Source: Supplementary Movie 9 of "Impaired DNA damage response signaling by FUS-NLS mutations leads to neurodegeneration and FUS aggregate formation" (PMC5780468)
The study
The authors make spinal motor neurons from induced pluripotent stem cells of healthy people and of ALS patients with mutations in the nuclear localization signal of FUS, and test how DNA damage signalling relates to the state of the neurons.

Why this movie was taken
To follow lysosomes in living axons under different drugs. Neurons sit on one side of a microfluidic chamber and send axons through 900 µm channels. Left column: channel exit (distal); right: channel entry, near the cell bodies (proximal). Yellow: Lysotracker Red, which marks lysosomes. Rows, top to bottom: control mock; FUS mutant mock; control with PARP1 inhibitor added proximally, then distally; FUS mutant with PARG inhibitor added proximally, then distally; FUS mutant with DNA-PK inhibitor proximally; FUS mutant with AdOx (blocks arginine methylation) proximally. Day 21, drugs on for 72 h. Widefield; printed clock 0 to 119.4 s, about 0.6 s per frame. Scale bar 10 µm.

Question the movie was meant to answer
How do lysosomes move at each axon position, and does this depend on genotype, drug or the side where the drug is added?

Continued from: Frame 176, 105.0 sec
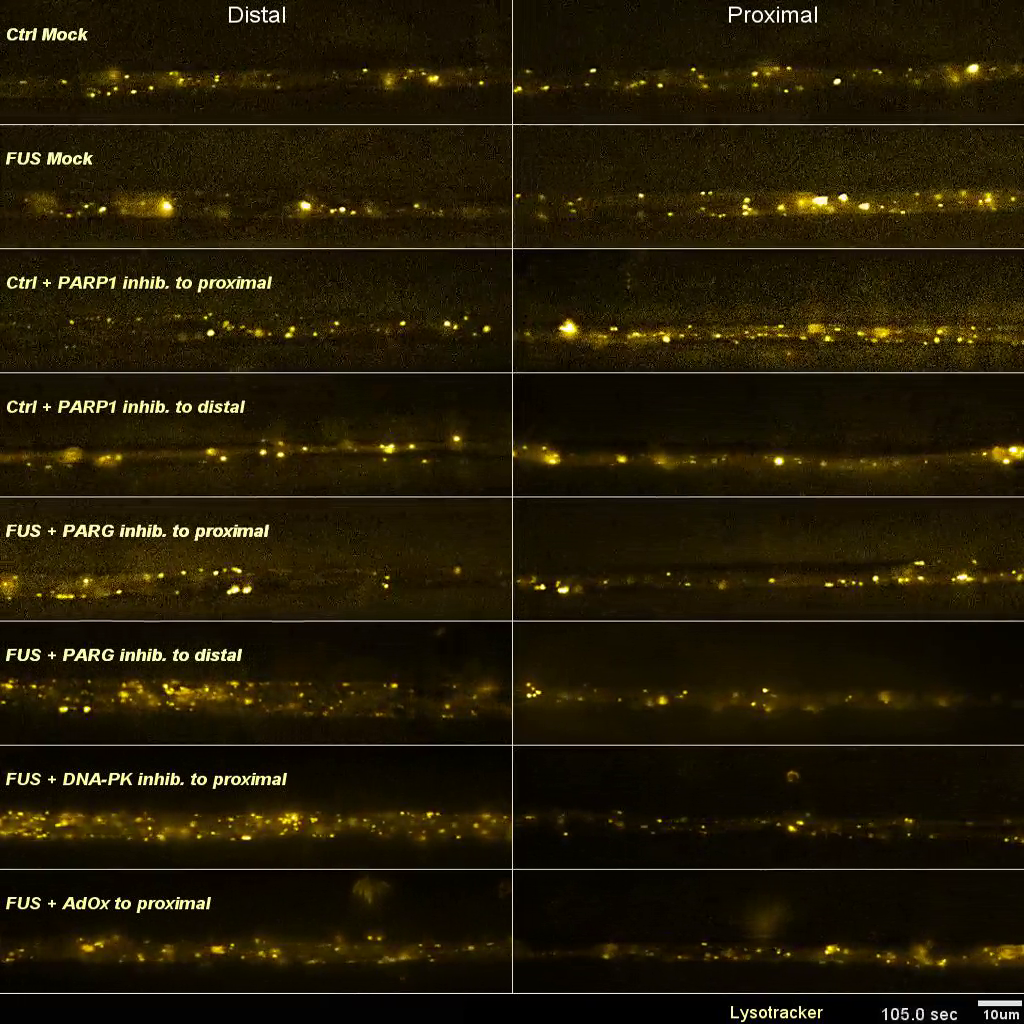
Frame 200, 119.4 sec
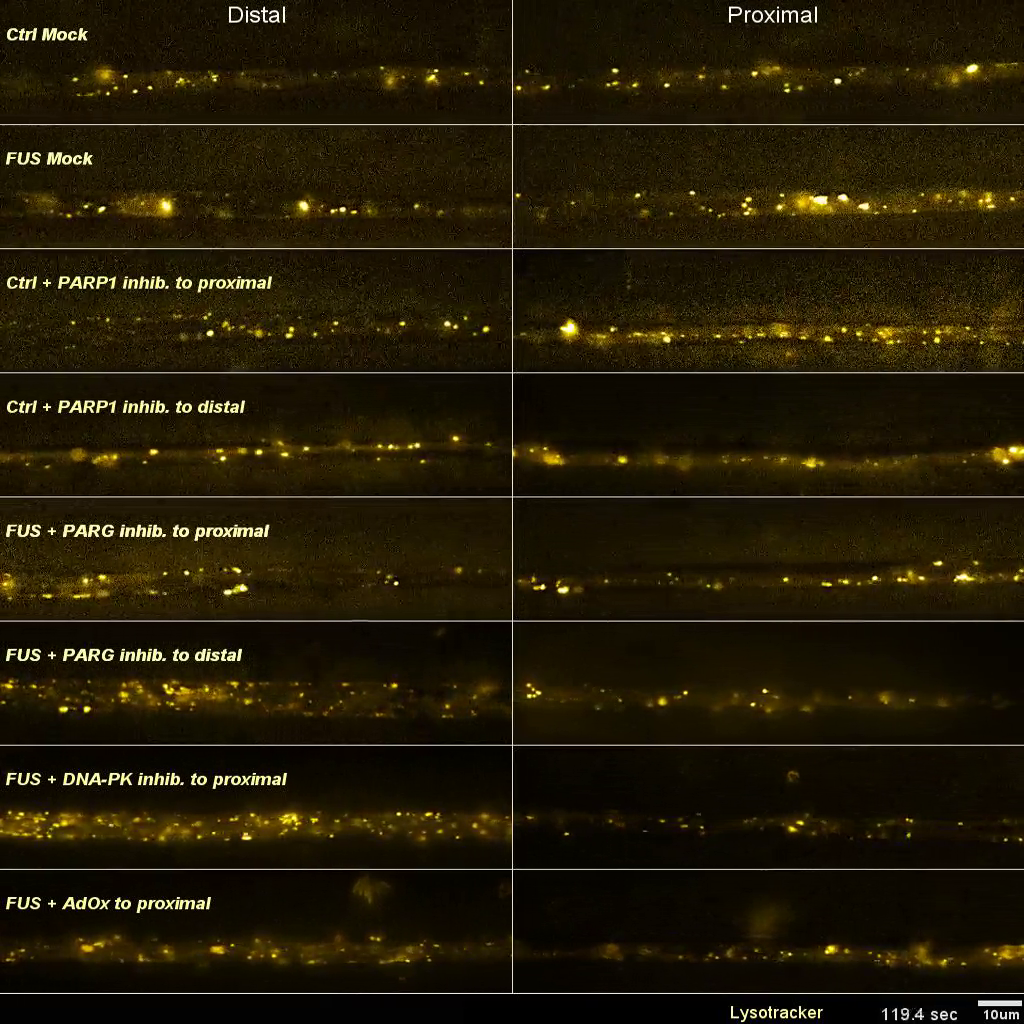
Dynein-type transport regains speed in the proximal control axons with distal PARP1 inhibitor. Their large lysosome creeps toward the presumed soma, pauses between about 112 and 115 s, then runs roughly 4 µm at 0.8 µm/s. The earlier slow crawl was therefore a reversible state, perhaps drag or a transient tether, rather than motor failure. Distally, puncta again redistribute in these axons, so local PARP1 inhibition spares traffic.

In distal FUS axons with DNA-PK inhibitor, a lysosome runs a further 13 µm or so toward the presumed soma, and with AdOx another goes about 7 µm outward. With proximal PARG inhibitor a distal pair beyond the bright parked ones separates and shifts about 2 µm. These three treatments therefore fit recovery of distal transport, whereas distal PARG inhibitor leaves every punctum in place to the end.

Both large distal bodies in mock FUS axons stay parked, as do most distal lysosomes in controls with proximal PARP1 inhibitor. That resemblance suggests that impaired PARP1 signalling near the nucleus could cause distal arrest, probably through FUS, while proximal motors keep working. One bundle per condition cannot establish this.

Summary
Spinal motor axons carry acidic lysosomes and late endosomes along microtubules. In axons generally, kinesins drive outward runs and dynein drives runs toward the soma. Over 119.4 s, every bundle but one held a docked and a mobile population.

Near the cell bodies, lysosomes moved in every condition, including mock-treated FUS mutants, where one ran about 7 µm after 22 s on the soma side of an immobile cluster. In proximal control axons with distal PARP1 inhibitor, a large lysosome slipped back, reversed at about 53 s, and gained about 26 µm toward the presumed soma by the end, alternating pauses, crawls and runs. Between 50 and 75 s a tight pair passed it going outward for over 60 µm at 2.6 to 2.8 µm/s, so both motor directions were active.

Distally, behaviour diverged. Mock controls and controls given PARP1 inhibitor distally kept redistributing puncta. Mock FUS axons and controls given proximal PARP1 inhibitor held nearly all theirs. FUS axons given proximal PARG inhibitor, DNA-PK inhibitor or AdOx moved lysosomes; those given PARG inhibitor distally did not.

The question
The movie answers well at the level of single bundles. Tracking the brighter puncta from about 21 s on gives these distal runs longer than 4 µm: about 25 in mock control, 2 in mock FUS, 1 in control with proximal PARP1 inhibitor, 21 with distal PARP1 inhibitor, and in FUS axons 17 with proximal PARG inhibitor, none with distal PARG inhibitor, 13 with DNA-PK inhibitor and 11 with AdOx. In the dense DNA-PK bundle most puncta are still parked, so recovery there is partial. Proximal lysosomes run in both genotypes and under every drug.

Distal transport thus depends on genotype and on the side of the drug, with the nuclear side decisive. The pattern fits PARP1-dependent FUS signalling near the nucleus, though nothing here reports FUS or PARP1 activity. Purified P525L FUS does not directly slow kinesin-1 (PMC7957795), which also points away from a simple block of the motor.

Two limits remain. Each condition is one bundle. The proximal panel labelled FUS with proximal PARG inhibitor shows the same recording as the panel labelled FUS in Supplementary Movie 3, so it should not be used to judge the drug.

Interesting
Mock FUS distal axons contain two large, parked acidic bodies with diffuse surrounds. They could be axonal swellings or stalled autolysosome clusters. Another distal FUS bundle, in Supplementary Movie 3, lacks such a compact pair yet is also nearly still, so the bodies are probably not needed for arrest. Their immobility is certain; their identity is not. LAMP1, tubulin and cathepsin-activity labelling with correlative electron microscopy would distinguish them.

With proximal PARG inhibitor, most long distal FUS runs go outward (about 13 of 17), whereas in mock controls most go toward the presumed soma (19 of 25). If the panels keep the chamber's orientation, outward transport recovers more than return transport. The direction count is fairly secure, the orientation is assumed, and one bundle may be atypical. Labelling the soma side and tracking more bundles would test it.

The large lysosome under distal PARP1 inhibitor slowed to about 0.25 µm/s, then resumed 0.8 µm/s. A transient tether or opposing kinesin could explain this. The speed change is fairly secure, its cause a guess. Fast imaging with microtubule, mitochondrial and ER markers, plus acute dynein or kinesin inhibition, would test it.

